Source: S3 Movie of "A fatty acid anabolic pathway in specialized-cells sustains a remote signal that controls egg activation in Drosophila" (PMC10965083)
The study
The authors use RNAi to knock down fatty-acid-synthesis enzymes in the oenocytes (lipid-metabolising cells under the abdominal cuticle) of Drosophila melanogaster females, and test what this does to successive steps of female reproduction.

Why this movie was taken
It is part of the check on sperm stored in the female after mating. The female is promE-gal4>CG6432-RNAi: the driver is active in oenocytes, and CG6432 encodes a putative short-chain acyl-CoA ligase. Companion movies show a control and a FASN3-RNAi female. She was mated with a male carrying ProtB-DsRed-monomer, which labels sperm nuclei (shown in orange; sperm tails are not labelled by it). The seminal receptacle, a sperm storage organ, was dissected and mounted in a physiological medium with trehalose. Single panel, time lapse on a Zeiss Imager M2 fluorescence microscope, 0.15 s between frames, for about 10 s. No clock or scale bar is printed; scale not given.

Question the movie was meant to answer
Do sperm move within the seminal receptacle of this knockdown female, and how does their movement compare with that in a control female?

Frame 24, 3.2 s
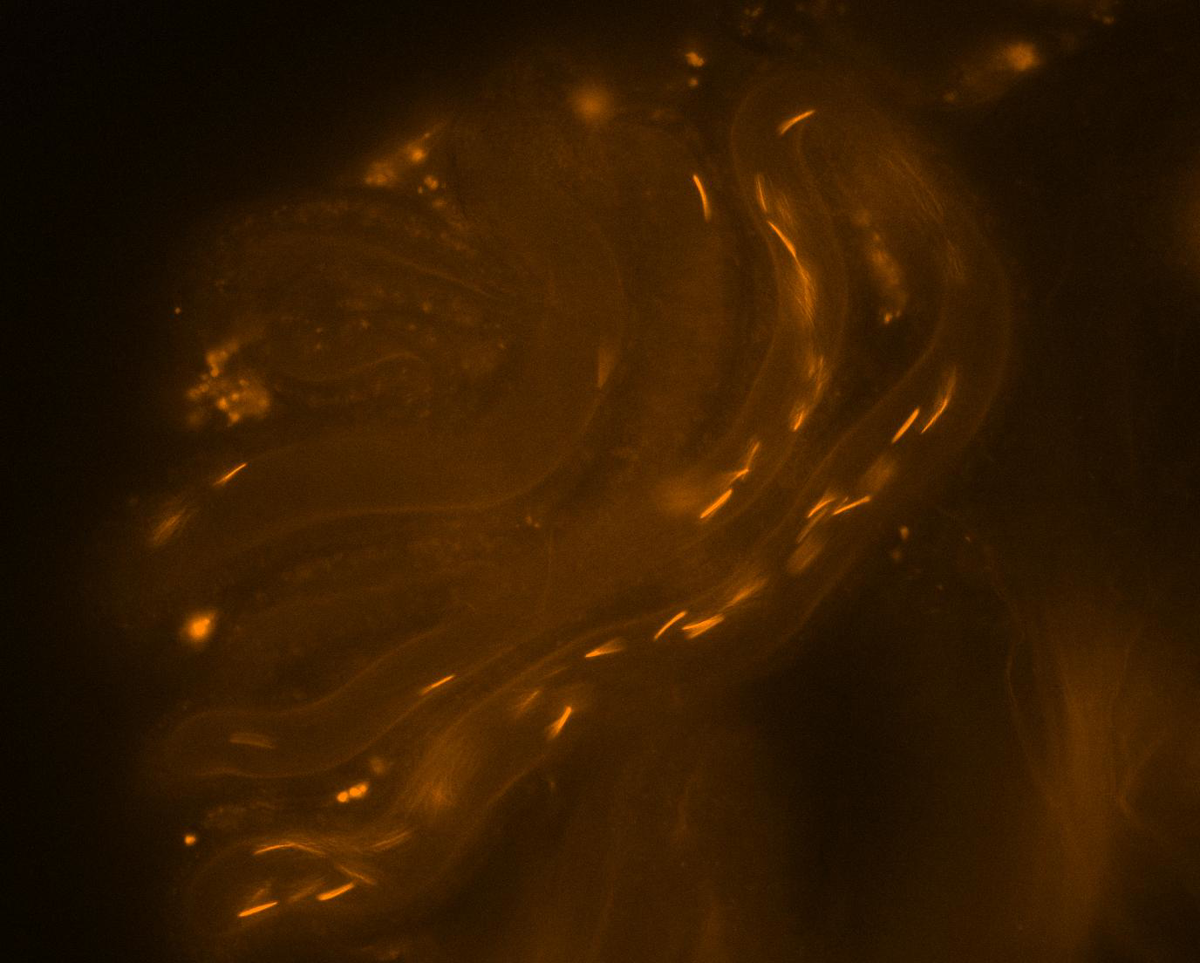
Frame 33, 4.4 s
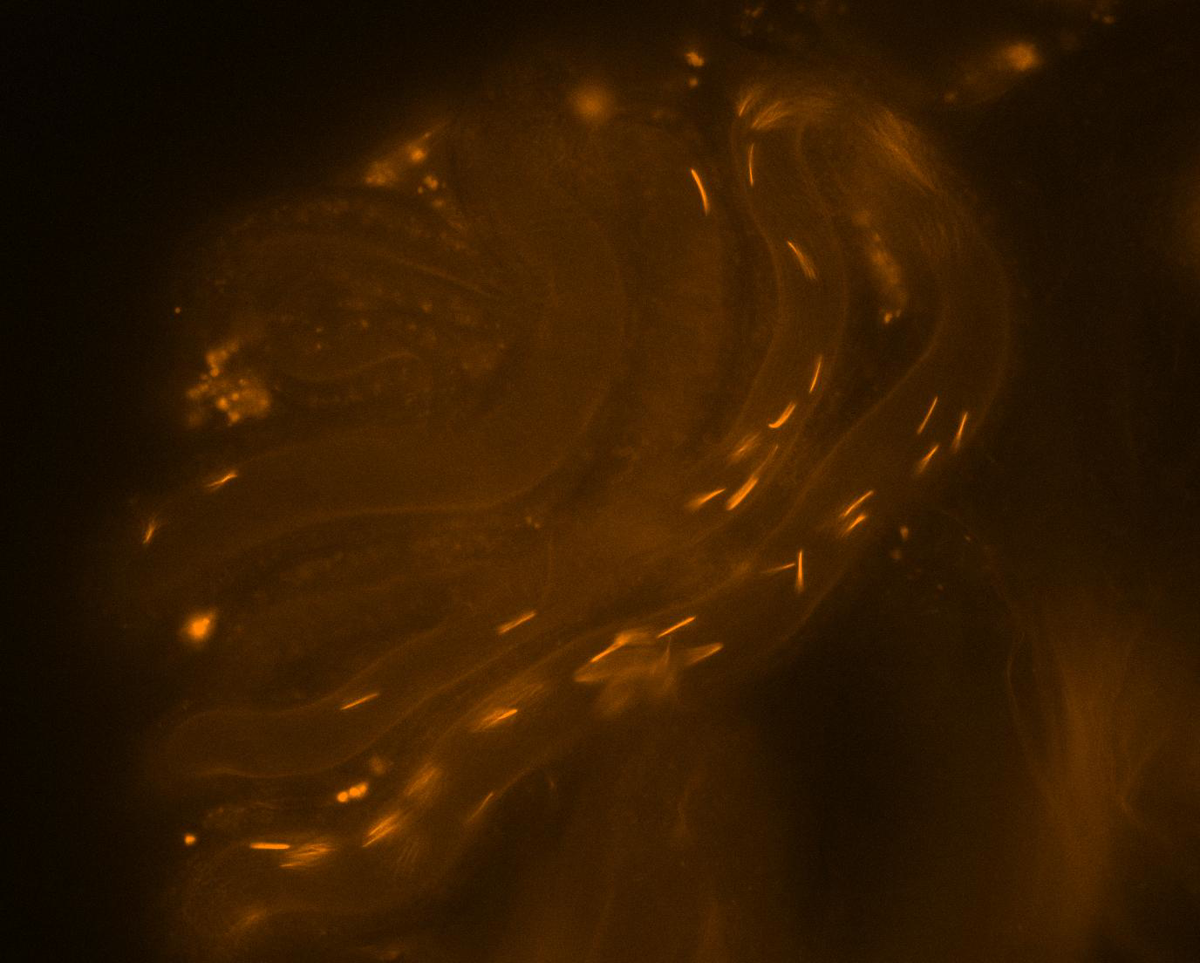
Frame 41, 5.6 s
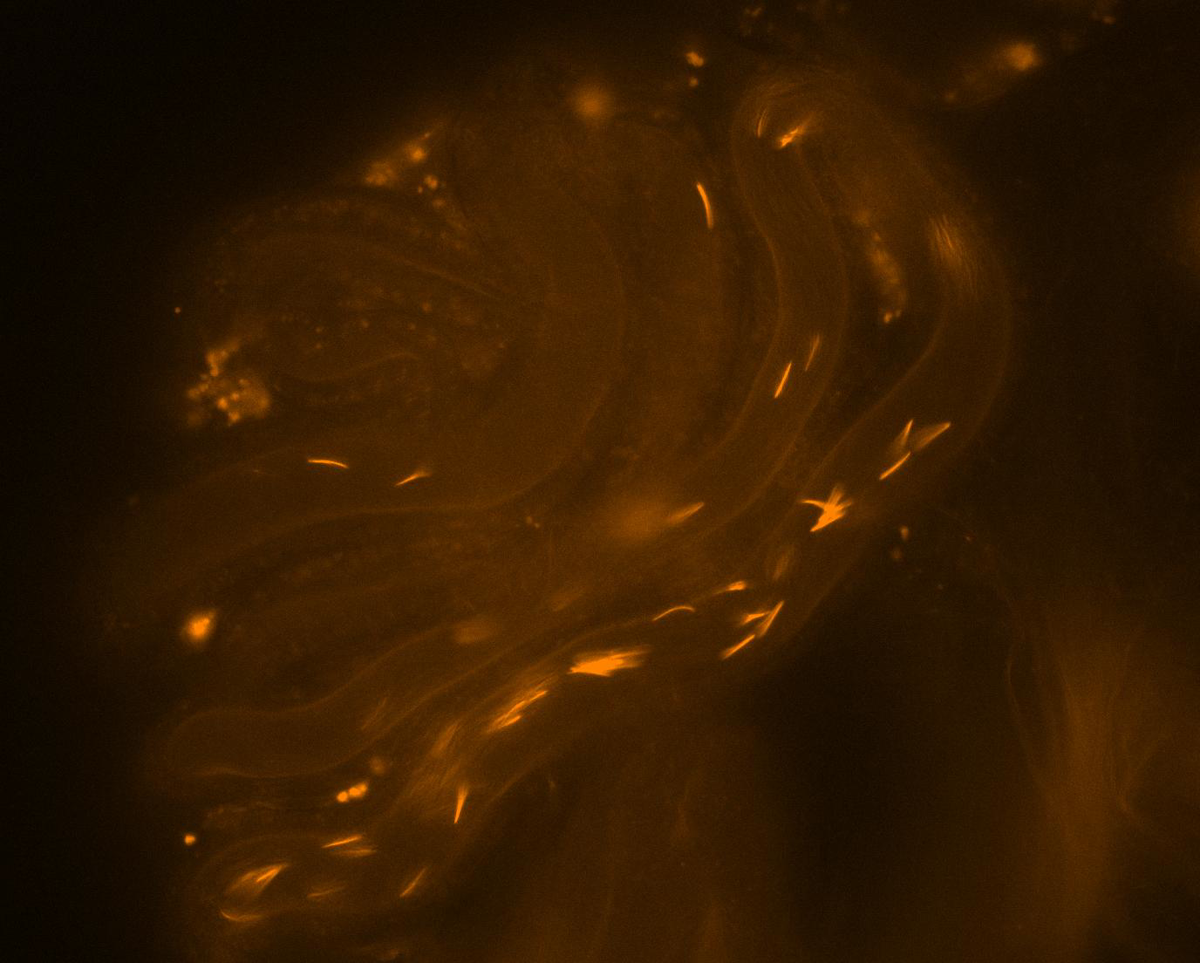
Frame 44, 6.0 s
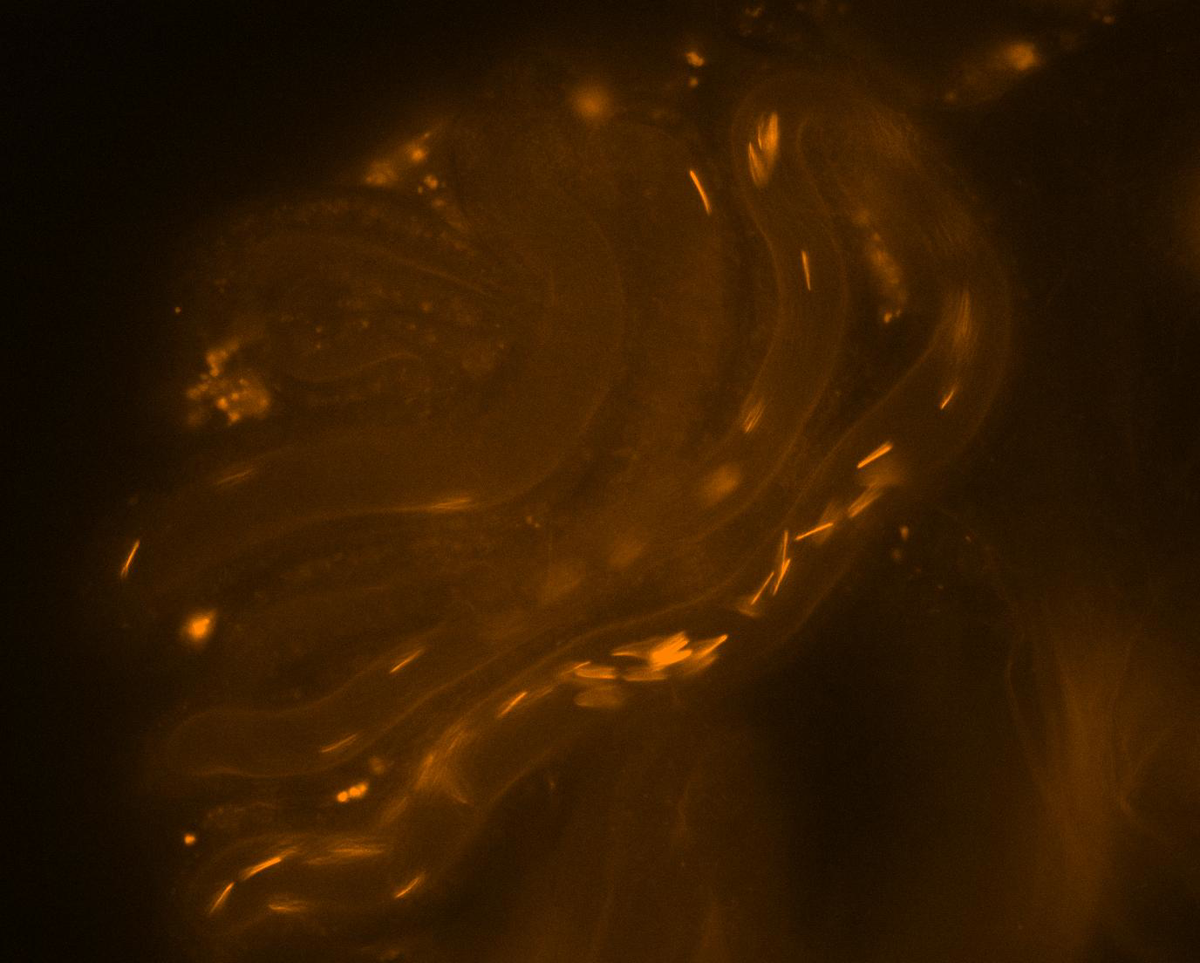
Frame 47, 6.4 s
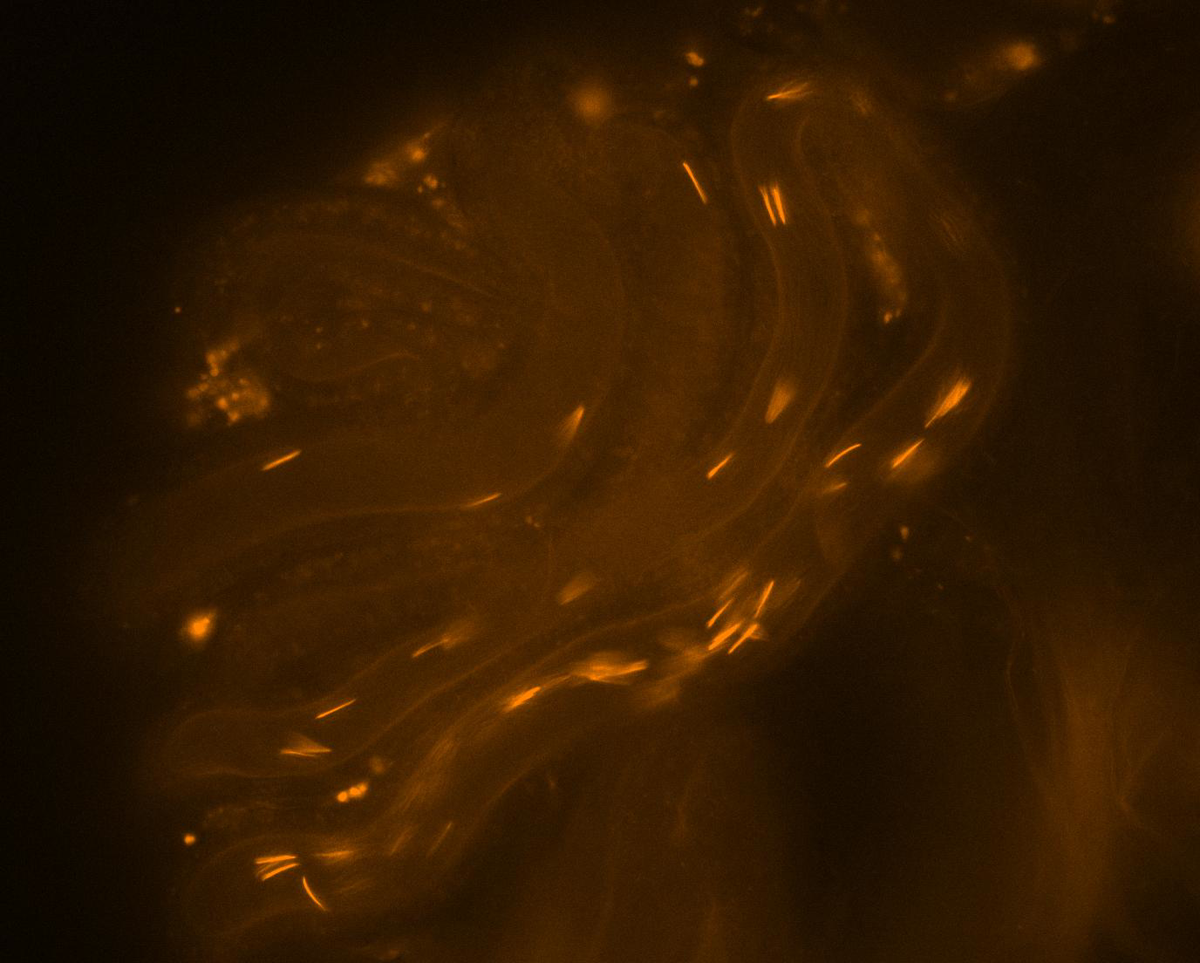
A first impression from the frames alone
Sperm heads ramp from slow creep to sprint over a few frames on the same arc, in opposite directions. Seen: from 2.8 to 3.6 s a single head rounds this arc outward. Its steps, read from contact sheets, grow from about one nuclear length per frame to about two and a half, then level off. From 7.1 to 7.8 s another head rounds the same arc inward with a similar ramp: about half a length per frame, then over one, then over two. The last step of that run is less certain, because a hazy head lies nearby. Yet from 6.2 to 7.1 s a head covered the same arc inward at a steady one length or so per frame, so the duct shape alone does not set the speed. Known: the flagellum is nearly 2 mm long and usually leads in this organ, with the head trailing. Inference: the head may creep while its tail is slack or folded and sprint once the tail is drawn taut. Head speed would then report slack in the tail rather than whole-cell swimming speed. A switch in flagellar beating, or release from wall contact, could look the same. If the slack idea holds, mean head speed is a poor measure for comparing genotypes.

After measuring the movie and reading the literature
Two sperm heads stall briefly, then sprint
In a fly's sperm-storage tube, two sperm heads arrived fast, crept for about half a second and then moved off roughly ten times faster, so a sperm's head speed over a few frames is not a steady property of that sperm.

The cause of what is seen here is untested: only sperm heads are labelled, and no tail is visible. A fly sperm is nearly 2 mm long and in the female tract its tail usually goes first (read in PMC3098850). The first reader saw two heads accelerate along a sparse arc and suggested that each crept on a slack tail and sprinted when it pulled taut.

The acceleration is real in 2 of 5 tracked heads, in one female. One outward head took steps of 14, 4, 9 and 9 pixels, then 58, 56, 78, 85 and 98. One inward head took 17, 8 and 19, then 51 and 97. A head is about 35 pixels long. Drift is below half a pixel and no frames repeat. While one head crept, another on the same arc moved 15-40 pixels per step, so frame timing is not the cause. Creeping heads were sharp and full length, which argues against motion in depth.

One correction: both heads arrived fast (52 pixels; 42-87 pixels). These are brief stalls between fast runs. The kymograph shows the tracks directly.

I then asked whether stalls belong to one bend. Three heads slowed at the apex of the arc, but one did not, and the second stalling head probably crossed it at full speed. A shuffle test that allows for choosing the site afterwards gave p between 0.09 and 0.50. A fixed slow spot is not established, which agrees with the reader that duct shape alone does not set speed. Nor do the 42 pooled steps fall into two clear speeds.

Repetition is weak. In the control, 1 of 5 tracks sped up about threefold and the others stayed slow or fast. In the FASN3-RNAi movie, 0 of 3 made the change, though one varied sixfold while turning round. Most heads are too crowded to link, so nothing can be said about genotype.

I favour heads being towed and briefly held up. In one stall the head lay askew to its path and lined up when it sprinted; in the other it was aligned throughout. Slack is possible, since the lost distance is about 4% of a tail, but a change in beating would look much the same.

The paper gives only mean speeds. Trailing heads, variable speeds and still heads on beating tails are known. What remains new is stall and sprint within one stored head, in two cases; I found no earlier report in open papers.

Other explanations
1. Slack or folded tail drawn taut (the reader's idea), about 25%. For: run 1 fell about 284 px, 8 head lengths, short of sprint distance; with a 9-um head and 1.9-mm tail (established knowledge) that is only about 4% of the tail, so it is possible; run 1 aligned on sprinting. Against: no tail imaged; run 3 aligned while creeping. Not separable from the best explanation here.
2. Change in flagellar beat or its direction, about 23%. For: run 3 moved back slightly before sprinting; beating and displacement come apart in the seminal vesicle (PMC10786823). Untestable at 7 frames/s without tails.
3. Wrong links between sperm, about 8%. Run 1 is alone but changes focus at frames 22-23; run 3 rests on a hazy link at 50-51 and a long step at 56-57. The jumps 22-23 and 53-56 are the only candidates on that part of the arc.
4. Duct turning in depth, about 4%. Against: creeping heads are sharp and full length.
Drift, repeated frames and uneven timing are excluded.

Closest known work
Nearest: PMC3098850 (opened in part). Dual-labelled D. melanogaster sperm move tail first in uterus and seminal receptacle, 220 of 222 heads trailing; heads tracked, average speeds given. Same: trailing heads, same nuclear label. Left as new: fast-slow-fast steps within one stored head, which I did not find in the passages read.
PMC10786823 (opened in part): tracked heads, individual speed varied, tails beat while heads stay still in the seminal vesicle. Same caution about head speed; other organs, no transitions within a sperm found.
PMC3210755 (opened in part): seminal receptacle movies at 10 frames/s, motile versus clumped sperm; no step analysis found.
PMC10847118 (opened in part): ridged lining of the receptacle and packed tails; no speeds found.
PMC4354980 (not opened, listing only): transient attachments diversify mouse sperm swimming; same general kind, free swimming.

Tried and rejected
Rejected on testing: heads slow at one fixed bend. It looked like 3 of 4 heads until run 3's frame-57 position, which I had first set aside as off the lumen, was checked; a head in frame 70 lies at nearly the same place, so it cannot be excluded. Scan-corrected p is 0.09-0.50. An inward head in frames 67-69 moved about 145 px per frame, also with no stall, but was too sparsely sampled to count.
Two speed modes: looked for, not found (42 steps, 5 heads; too few to exclude).
Automatic tracking of all heads was not attempted: sprint steps of 60-100 px exceed head spacing in crowded limbs and would bias links to slow. Kymographs and hand tracks were used.
Fan-shaped heads as a sign of beating: dropped, since a tilted, partly defocused rod looks the same.
Genotype comparison: rejected, one female per movie and different crowding.
Absolute speeds: not claimed, no scale; with a 9-um head, creep would be about 15 and sprint about 160 um/s, inference only.

